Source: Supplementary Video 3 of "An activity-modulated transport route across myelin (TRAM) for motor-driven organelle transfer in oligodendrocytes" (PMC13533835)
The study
The authors use live imaging of mouse oligodendrocytes, the cells that wrap axons in myelin, to ask whether organelles inside the narrow cytoplasm-filled spaces of formed myelin sheaths are static remnants of development or serve a function.

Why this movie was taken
It is part of the basic live-imaging description in myelinating cell cultures made from embryonic mouse spinal cord, apparently without drug treatment. Some oligodendrocytes express tdTomato, which fills the cytoplasm and outlines the myelin's cytoplasmic spaces (apparently the grey channel). Oligodendrocyte peroxisomes carry mEos2-PTS1 (green). The caption places the view in internodal myelin, the stretch of sheath between its two ends. It is a single narrow panel; objects can leave the focal plane. The large blurred green area at the left is not identified in the paper. Frames are 10 s apart, with a printed clock running from 0 to 190 s. No scale is given.

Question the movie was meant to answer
What do individual peroxisomes in the myelin sheath do over a few minutes, and does their position change?

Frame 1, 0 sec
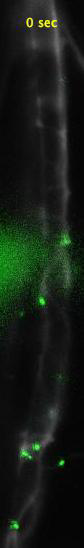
An oligodendrocyte has wrapped an axon here, and its sheath keeps thin cytoplasmic channels between regions of compacted membrane. tdTomato fills that cytoplasm, so the two long, roughly parallel strands joined by fine cross-bridges are probably the channels along the edges of one internode, with smaller connections across it. In other work, such channels contain microtubules and link the sheath to a distant cell body, making them the likely route for organelles and supplies.

The peroxisomes are marked by mEos2-PTS1, a fluorescent protein imported into their matrix through a peroxisomal targeting signal. They oxidise very-long-chain fatty acids, make early precursors of the plasmalogens abundant in myelin, and break down hydrogen peroxide.

At the start, peroxisomes are sparse and unevenly spread: single puncta lie along the strands, while several sit close together at a wider cytoplasmic region lower in the sheath, where the close-up separates at least two groups. One punctum beside this region has no clear tdTomato around it, so it may belong to a neighbouring unlabelled oligodendrocyte or a very thin channel. The broad haze is possibly an out-of-focus cell body.

One frame cannot separate anchored from travelling peroxisomes; the following minutes test whether they hold position, jitter locally or move along the channels.

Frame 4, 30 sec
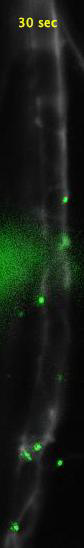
One peroxisome is now travelling along a cytoplasmic channel, while its neighbours stay put. It is distinct on the brighter tdTomato-filled strand by 10 s, and at 20 and 30 s it is further along toward the stationary peroxisome signal beside the haze. A faint speck higher on the strand at 0 s may be the same organelle out of focus, which would fit the spacing.

The steps are similar in length and all in one direction, the last slightly shorter. Diffusion would be expected to wander back and forth, and the strand itself does not slide. Bulk cytoplasmic flow is less likely too, since peroxisomes elsewhere in the sheath are not carried along. Motor-driven transport on microtubules is therefore the probable mechanism, though kinesin and dynein cannot be told apart without knowing microtubule polarity or where the cell body lies.

The other peroxisomes, including the groups in the wider cytoplasmic region, only jitter, probably tethered or confined. The channel is thus open enough for an organelle to pass through this stretch.

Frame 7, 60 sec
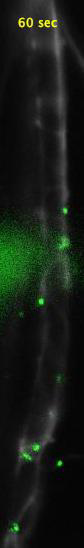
The travelling peroxisome slows abruptly and then pauses in the channel. By 40 s its advance has fallen to about a quarter of the preceding step, by 50 s it is barely measurable, and by 60 s there is almost no net movement. It stops short of the stationary peroxisome signal beside the haze. The visible gap argues against a collision with that signal, and the surrounding strand has not shifted.

With 10 s sampling, the sudden drop could mean a stop soon after 30 s followed by creeping, or brief runs broken by pauses. In other cells, peroxisomes often alternate between these states as motors detach, opposing motors compete or the organelle becomes tethered. The tdTomato strand looks dimmer along the stretch from about here onward, so a thinner channel could also be holding it up, although the strand may simply be leaving focus.

The other peroxisomes still only jitter in place. A stationary peroxisome in this sheath may therefore be a paused traveller, and only later frames can show whether this one resumes, reverses or stays anchored.

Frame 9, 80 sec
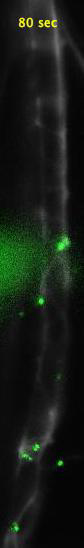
The paused peroxisome resumes travel in its original direction, so its stop was temporary rather than lasting anchorage. It creeps forward by 70 s, then covers a much longer stretch by 80 s, when its separate spot is gone and a bright, compact spot appears within the stationary peroxisome signal beside the haze. This spot is probably the traveller, though its path was not sampled and a resident coming into focus could look similar.

A slow step followed by a fast one fits motors re-engaging with a microtubule, or a tether letting go. Any narrowing of the channel was evidently passable.

The new spot lies on the side of the resident signal where the two tdTomato strands come close together, so the traveller may have slipped alongside the residents rather than stopping at their near edge. Overlap here cannot show contact or fusion; the next frames will show whether it stays or leaves. The peroxisomes elsewhere still only jitter.

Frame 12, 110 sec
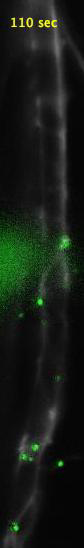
The travelling peroxisome probably leaves the resident group beside the haze and carries on in its original direction, so the residents seem neither to have captured nor fused with it. By 90 s a peroxisome lies on the oblique tdTomato-filled path beyond them, and by 100 s it sits just short of the next stationary peroxisome. At 110 s a faint spot lies just past that organelle. This is probably the traveller, dimmer because it is out of focus, since the spacing continues its steady steps. The resident signal returns to its former level, which supports the compact spot at 80 s having been the traveller. A swap, in which the traveller stops and a resident departs, would look alike and cannot be excluded.

The traveller now follows the opposite strand, so either the channels join here or a single channel winds around the axon and crosses in projection. Sustained, directed steps around a bend again favour microtubule motors. The stationary peroxisome is not dragged along as the traveller apparently passes, so it is probably tethered or lacks active motors, and the channel seems to leave room for passing. The other peroxisomes still jitter in place.

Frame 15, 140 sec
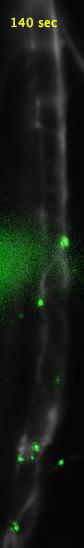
The travelling peroxisome probably keeps moving away from the stationary peroxisome it passed, still along the thin tdTomato-filled channel, but it appears slower. A very faint spot advances at 120 and 130 s in steps about a third as long as those just before, fading each time, and cannot be found at 140 s. It may be slowing under its motors, or it may be following a channel that curves around the cylindrical axon. Movement toward or away from the viewer would both shorten the projected step and take the organelle out of focus, so the apparent speed here may not be its true speed. Its direction does not reverse, which still fits microtubule motors, though the faintness makes this stretch less certain.

In the wider cytoplasmic region, the peroxisomes rearrange locally. The outer group stretches, then appears compact and shifted slightly outward, while the gap to its small neighbour widens by about half or more. This displacement is far shorter than the traveller's path, so these organelles are probably loosely confined rather than rigidly fixed.

The resident signal beside the haze brightens and becomes more compact at 140 s with no visible arrival. The gain is only about half of that at 80 s, which matched one traveller, so a small change of focus or position among the residents is the simpler explanation.

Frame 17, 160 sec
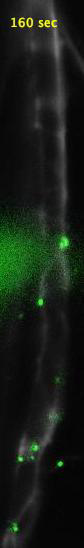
A peroxisome is probably entering the wider cytoplasmic region along the channel on its outer side. A faint mEos2 spot appears at 150 s just beyond the dim stationary peroxisome on that strand. By 160 s it is gone, and a broader signal lies one step further on, where tdTomato shows the cytoplasm opening out. The direction matches the earlier traveller's. Reaching the 150 s position from where the traveller was last seen at 130 s would also need almost exactly its earlier running pace, so this is plausibly the same organelle reappearing.

It would have had to cross to the other strand while unseen. In other work, cytoplasmic channels spiral around the sheath and contain microtubules (PMC7540923), so a turn around the far side of the axon could explain both the crossing and the disappearance, but no such path is visible here. The dim peroxisome was no brighter than usual at 140 s, so nothing shows the traveller overlapping it then, and a second peroxisome remains possible.

A separate weak mEos2 trace is already present in the wider region at 150 s. By 160 s the broad signal has two maxima, one at that trace and one on the outer side, which fits a new arrival beside a faint resident. A resident coming into focus could still add to it.

The established groups nearby barely move. Travelling and confined peroxisomes thus probably share this compartment, a possible stopping place, though arrest has not yet been shown.

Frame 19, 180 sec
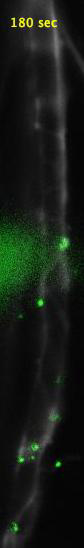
Directed travel is not visible in this interval, and the peroxisomes stay close to where they were. The signal that appeared at the outer entrance of the wider cytoplasmic region holds its position for 20 s. If it is an arriving peroxisome, it has paused there, and the traveller's earlier stop was about as brief, so this does not yet show lasting anchorage. A resident drifting into focus would look much the same, and the weak trace there at 150 s keeps that possible. The adjacent dim peroxisome stays in place, and its slightly weaker signal at 180 s is within the fluctuation it has shown throughout, so it gives no sign of a departure.

The established groups in the wider region only jitter, consistent with confinement by tethers or crowded cytoplasm. The isolated peroxisome beside the sheath shifts slightly toward it by 180 s, with no matching movement by its neighbours. The step is hardly larger than several it has already made, so jitter is the simplest reading.

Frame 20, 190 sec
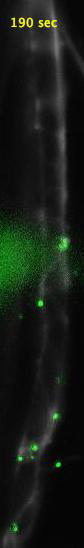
The peroxisome at the outer entrance of the wider cytoplasmic region is still in place after 30 s, and its mEos2 signal sharpens from a broad patch into one compact, bright spot with only a tiny shift. It has probably settled into the focal plane, and it is now about as bright as the traveller was when in focus. This supports one discrete organelle here and suits the traveller having stopped, but brightness cannot identify an organelle, so a resident remains possible. If it did arrive, this stop is slightly longer than the traveller's first pause, but the movie ends too soon to show anchorage.

The established groups still jitter, and the isolated peroxisome does not continue its small step toward the sheath, so that step was probably jitter rather than transport.

Over these three minutes, most peroxisomes stayed confined, while at least one ran, paused and resumed within the sheath. Peroxisomes in formed myelin can therefore change position, probably by motors on microtubules, although this movie does not test the mechanism or what the movement does for the sheath.

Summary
An oligodendrocyte's internodal sheath keeps thin, tdTomato-filled cytoplasmic channels beside its compacted membrane, and mEos2-PTS1 marks sparse peroxisomes along them. Most peroxisomes stay near their starting positions for all 190 s, including those grouped in a wider cytoplasmic region.

One peroxisome behaves differently. It runs along a channel from 10 to 30 s, slows sharply by 40 s and nearly stops at 50 to 60 s, then resumes in the same direction. It probably reaches the resident signal beside the haze at 80 s, when that signal gains about one traveller's worth of mEos2 for a single frame, and is beyond it by 90 s. By 110 s a faint spot suggests that it has passed another stationary peroxisome. It then fades, with shorter apparent steps, and is lost by 140 s. Its one-way runs along a stationary channel make microtubule motors the likely cause, while tethers or crowding probably confine the others.

At 150 s a faint spot appears on the opposite strand, at a distance that fits the traveller's running pace. From 160 s a signal sits at the outer entrance of the wider region and stays there, sharpening by 190 s to about the traveller's in-focus brightness. This is plausibly the traveller arriving, but a second peroxisome or a resident coming into focus is not excluded.

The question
The movie answers this partly. It clearly shows that an individual peroxisome can change position within formed myelin: compare 10, 30 and 60 s for the run and pause, then 90 and 100 s for renewed travel. Identity across 70 to 90 s is inferred, because the traveller overlaps the resident signal at 80 s and a swap with a resident would look alike. Most other peroxisomes only jitter, with typical 10 s displacements more than fifty times smaller than the traveller's fast steps, so mobility is mixed and mostly low over three minutes.

The movie does not establish what fraction moves in general, the speed (no scale is given), the mechanism, the final fate of the traveller, or whether movement serves the sheath.

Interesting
1. The traveller seems to pass stationary peroxisomes without dragging them. Mobility may therefore be set per organelle, by motors or tethers. Moderately sure, since passing could be overlap in projection. Fast volumetric imaging with labelled microtubules, and acute kinesin or dynein inhibition, would test this.

2. Peroxisomes gather where the cytoplasm widens, and one group rearranges locally between about 100 and 140 s. The wider region could be a stopping place or local metabolic site, or simply hold more organelles because it has more volume. The grouping is clear, its meaning is a guess. Peroxisome density normalised to tdTomato volume, plus long tracking of arrivals and departures, would separate these.

3. The traveller never reverses, and it crosses between strands in view at 80 to 100 s and, if the 150 s spot is the same organelle, crosses back out of focus. It may be following one channel that spirals around the axon, as described in other work (PMC7540923), on microtubules of one polarity or with one motor dominant. Low confidence, with one or two organelles. Volumetric imaging of the channel, and mapping EB3 comets and the cell body's position while tracking many peroxisomes, would test this.

